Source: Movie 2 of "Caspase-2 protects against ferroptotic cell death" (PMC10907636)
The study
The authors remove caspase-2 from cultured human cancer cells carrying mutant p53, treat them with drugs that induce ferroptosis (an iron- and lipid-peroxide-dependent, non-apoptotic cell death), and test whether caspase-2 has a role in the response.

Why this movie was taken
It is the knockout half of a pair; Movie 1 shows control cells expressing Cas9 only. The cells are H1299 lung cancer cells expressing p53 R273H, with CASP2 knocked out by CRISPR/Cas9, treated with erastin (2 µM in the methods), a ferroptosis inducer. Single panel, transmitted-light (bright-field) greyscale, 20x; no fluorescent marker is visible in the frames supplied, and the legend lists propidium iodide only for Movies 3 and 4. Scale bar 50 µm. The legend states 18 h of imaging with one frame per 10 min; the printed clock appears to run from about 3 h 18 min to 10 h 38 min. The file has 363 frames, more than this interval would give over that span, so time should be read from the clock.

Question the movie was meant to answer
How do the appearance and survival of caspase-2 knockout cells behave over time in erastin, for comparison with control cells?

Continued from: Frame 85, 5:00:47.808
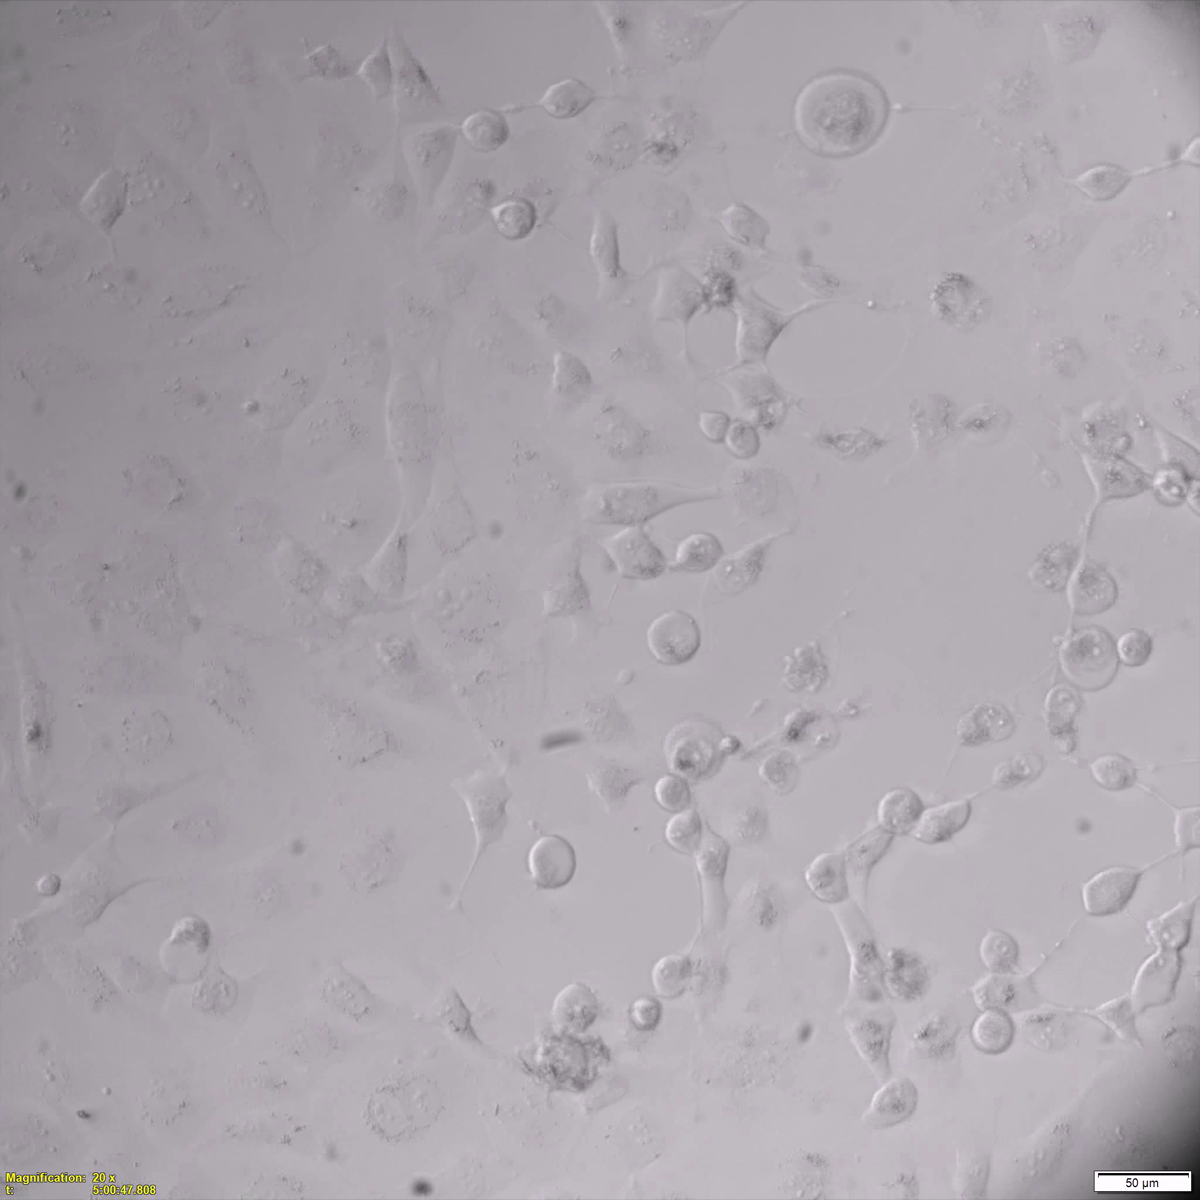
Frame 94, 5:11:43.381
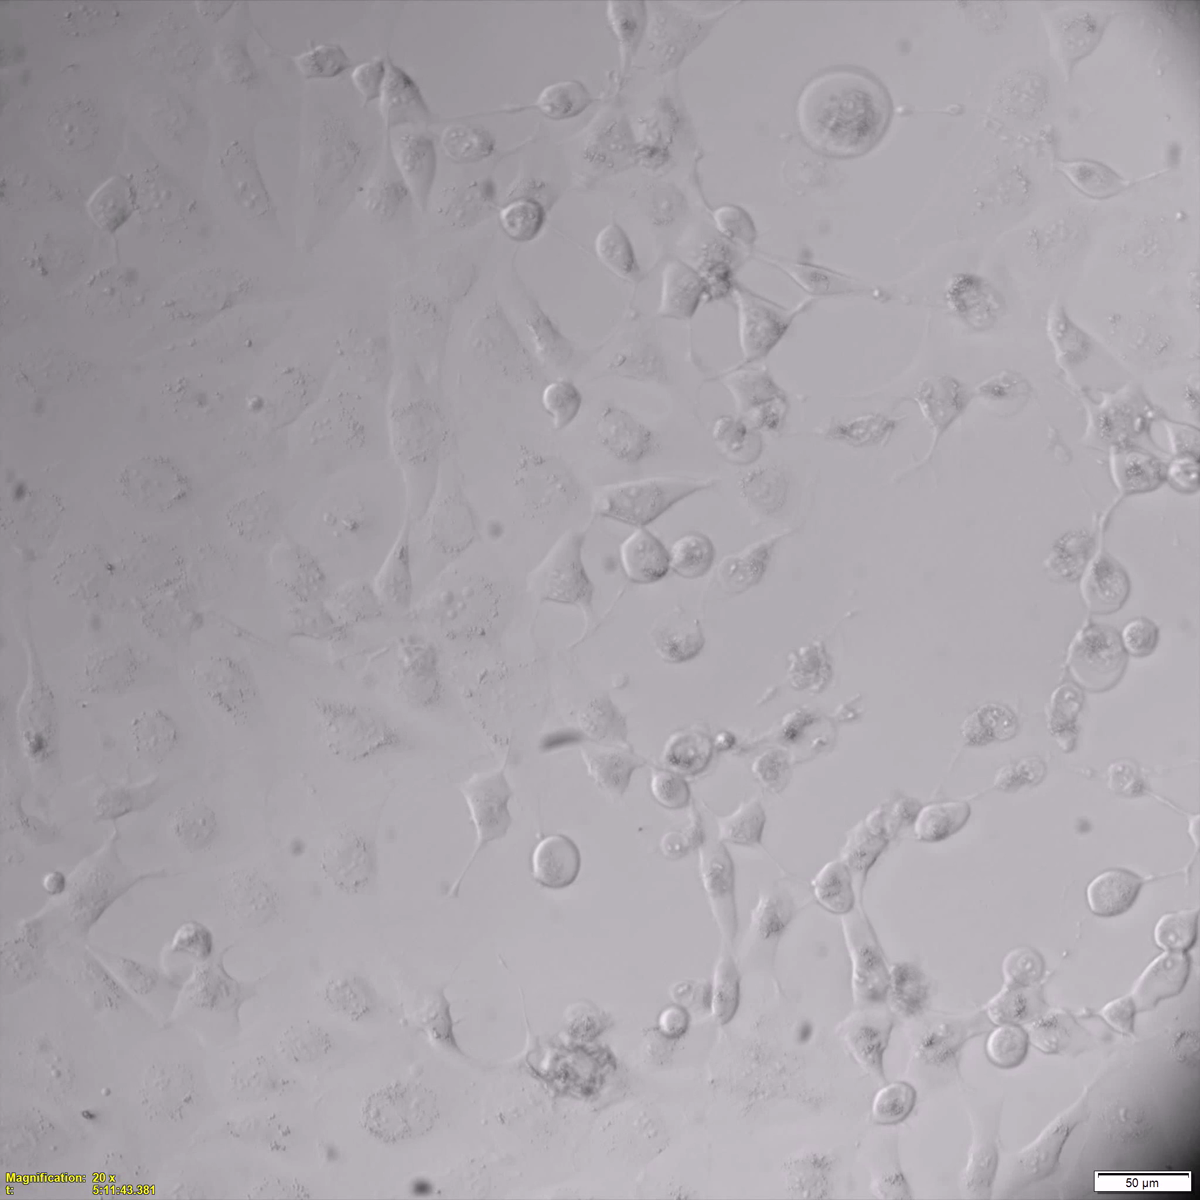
Rupture is now claiming several rounded cells within minutes of each other, while the sheet keeps feeding new cells into collapse. An isolated sphere left of the tethered clusters loses its smooth edge early. A few minutes later, a chain sphere crumples into lumps and a rounded cell near the lower clump shrivels, each abruptly after holding its outline. This suggests that damage builds unseen until the membrane suddenly leaks. The first cell touched no obvious neighbour, so contact is not needed, although a diffusible signal remains possible.

The rounded cell with the broad clear periphery loses that zone almost at once, leaving a compact granular body. A fluid-filled bleb has probably burst or deflated, which fits swelling before failure.

Other spheres, and the oval beside the crumpled chain cell, stay intact, so rounding does not set a fixed countdown. Previously flat cells meanwhile contract into polygons and spindles at several gap edges. Caspase-2 is evidently not required for either step.

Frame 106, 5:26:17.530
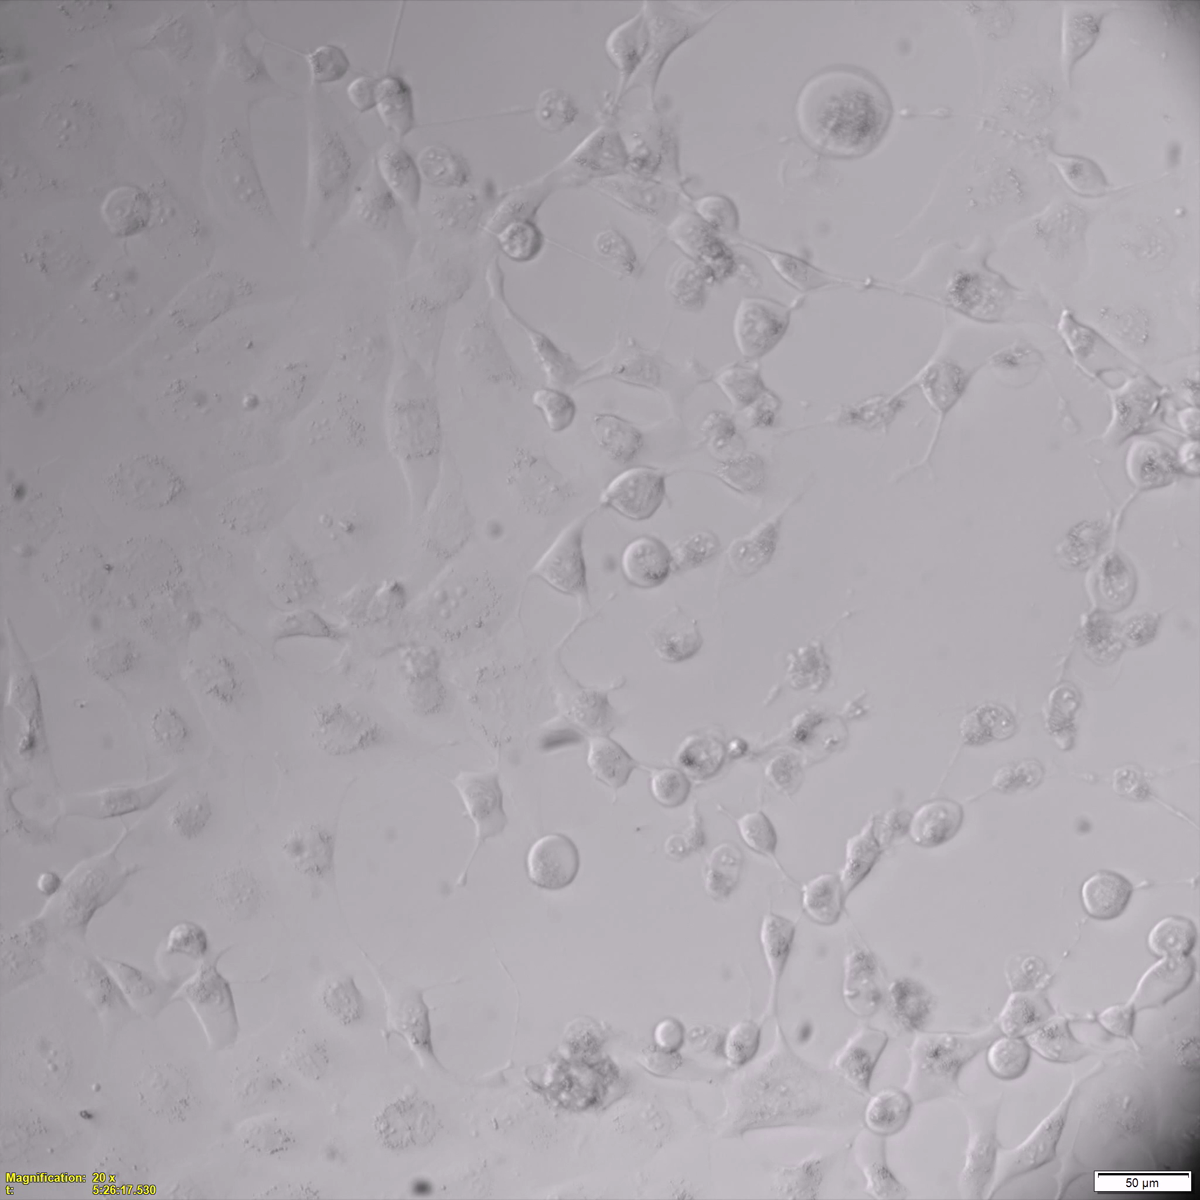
Two tethered spindles pass from stretched shape to granular remnant in about 10 minutes, so the rounded phase can be very brief even though their retraction began well before this interval. In the centre, one spindle shortens, parts from the cell below and becomes a smooth oval, then turns into a granular remnant with clear vesicles. A spindle hanging from the lower chain also bulges, lets go and loses its margin within minutes of it. The oval stage probably reflects adhesion loss plus some water entry, with the dulling marking membrane failure.

Elsewhere, a tethered lemon and a teardrop near the top, and the vesicle-bearing cell on the right with its round neighbour, become granular. That last pair could suggest passed damage, but in a touching central pair only the smaller sphere fails. The isolated lower sphere instead swells slowly, from about 25 to 28 µm across, with its margin still sharp, so its membrane probably admits water yet holds; the large haloed cell barely changes. Some rounded cells can thus far outlast others.

Flat cells still contract at gap edges, and an angular cell in the left sheet rounds up. Caspase-2 loss therefore leaves the sequence operating, at widely different paces.

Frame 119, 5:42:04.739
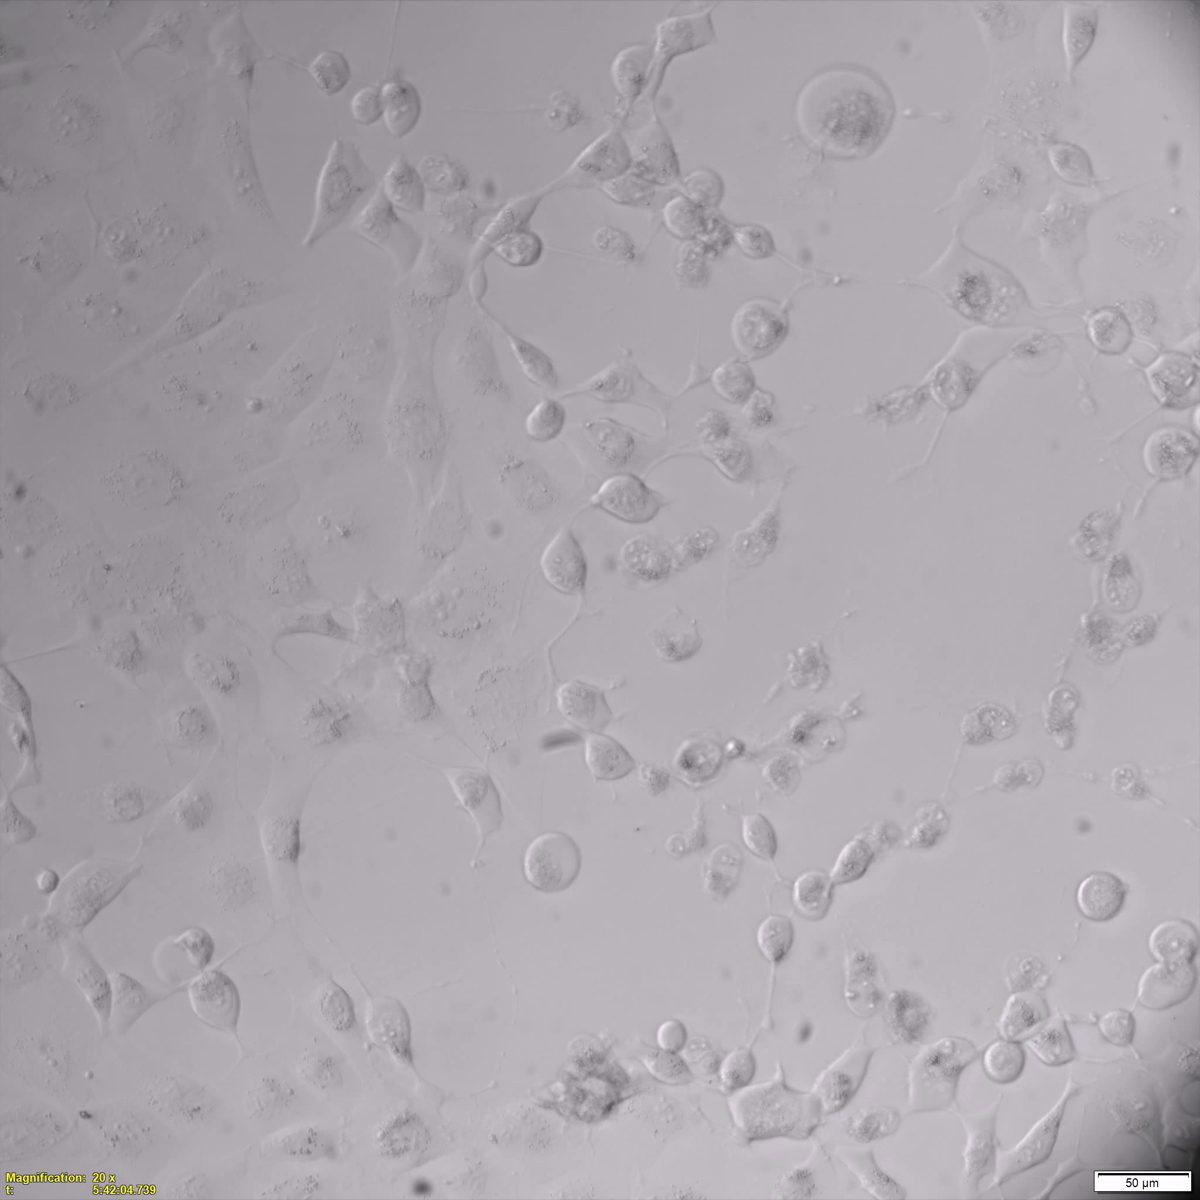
Collapse is now eating into the attached sheet on the left while earlier rounded cells keep rupturing, so caspase-2-deficient cells are still entering the sequence as others finish it. Flat cells there draw into concave-edged polygons and spindles, and a broad cell at the lower gap margin contracts as the stalked teardrop above it rounds up and its stalk thins, probably as adhesions release under cortical tension.

A small sphere in the central chain shrivels within the first few minutes. The larger sphere of the central pair, which had outlasted its partner, dulls into granules several minutes later, and the oval at the far end of the lower chain also loses its margin. The pair's delay fits either damage passed on slowly or independent thresholds.

The isolated lower sphere stays smooth while it widens further, from about 28 to just over 30 µm across, roughly a third more volume if it is spherical. This suggests slow water entry through a membrane that still holds. Swelling can therefore be prolonged before any rupture.

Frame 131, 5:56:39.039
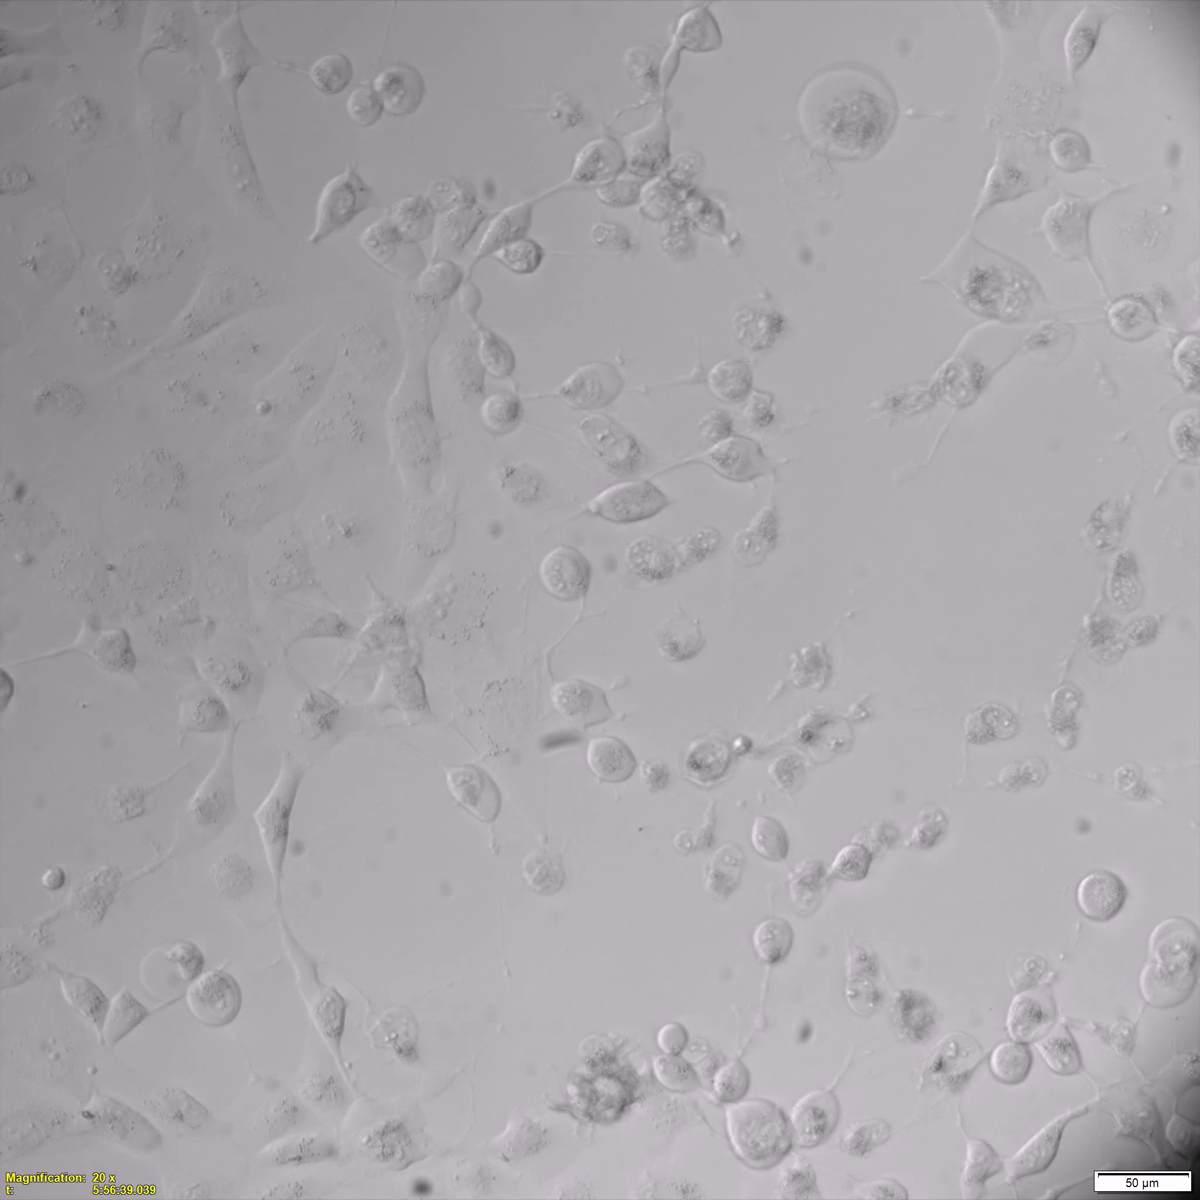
The isolated lower sphere has now failed, which supports slow swelling as a stage before rupture: it keeps widening to about 32 µm over the first several minutes as its edge pales, nearly twice its volume about 40 minutes earlier if spherical, then collapses within two or three minutes to a granular remnant. Its membrane probably held while water entered, then lost the ability to contain cytosol. With no touching neighbour, it again shows that contact is not needed. The large sphere above the central chain ruptures sooner in the interval, and a spindle at the lower gap margin also ends as granules. The big haloed cell near the top keeps its size while its rim slowly loses contrast.

Other caspase-2-deficient cells are moving up behind them. The tethered teardrop in the centre gradually becomes a smooth sphere, and the broad polygon at the lower margin rounds into a large, bulging body, probably through adhesion loss with some swelling. In the left sheet, flat cells draw into spindles and angular bodies joined by thin strands, so the attached reserve is shrinking.

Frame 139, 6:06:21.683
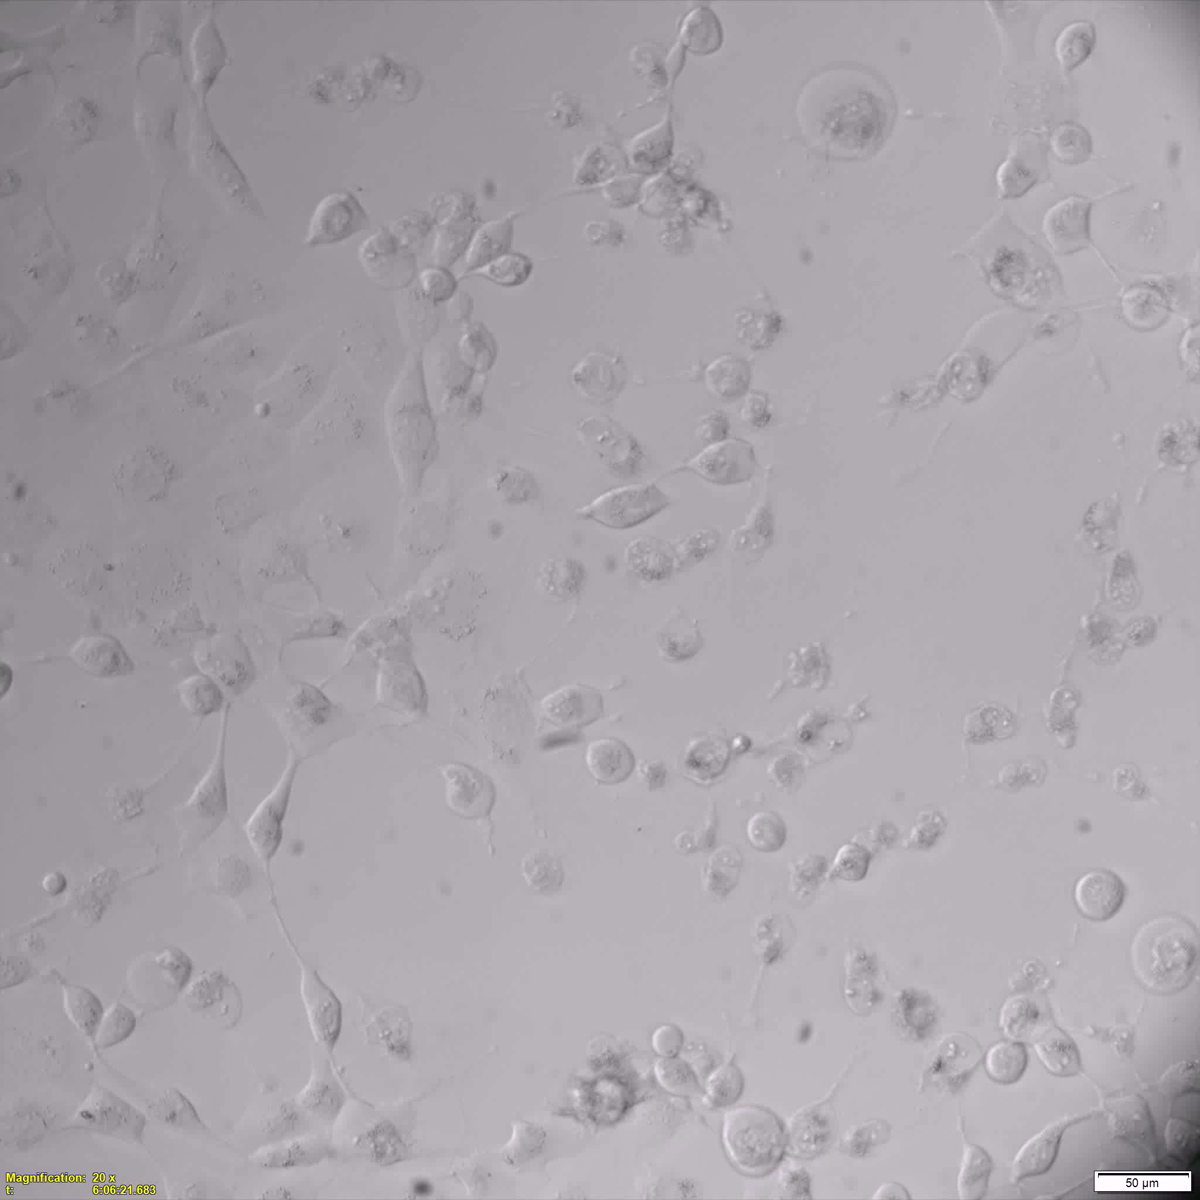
Membrane failure now reaches several rounded cells that touch nothing in common, while the cells behind them keep detaching. The central teardrop-turned-sphere stays smooth for more than half the interval, then becomes a granular remnant within a few minutes, so it ruptured soon after rounding. The three clustered spheres near the top left all turn granular within these ten minutes. Their near-synchrony fits damage passing between them, or sister-like cells sharing a similar antioxidant reserve. In the lower half, a tethered oval and a sphere beside the old two-lobed cell also fail, yet the large isolated sphere on the right stays smooth.

At the right edge, a two-lobed cell becomes one large sphere with a clear periphery around its granules, much like the haloed cell near the top. Probably a fluid-filled bleb has spread around the body as membrane lifts from the cortex, so blebs need not burst at once.

In the left sheet, angular cells round into ovals and flat ones narrow into spindles, so caspase-2-deficient cells are still entering collapse.

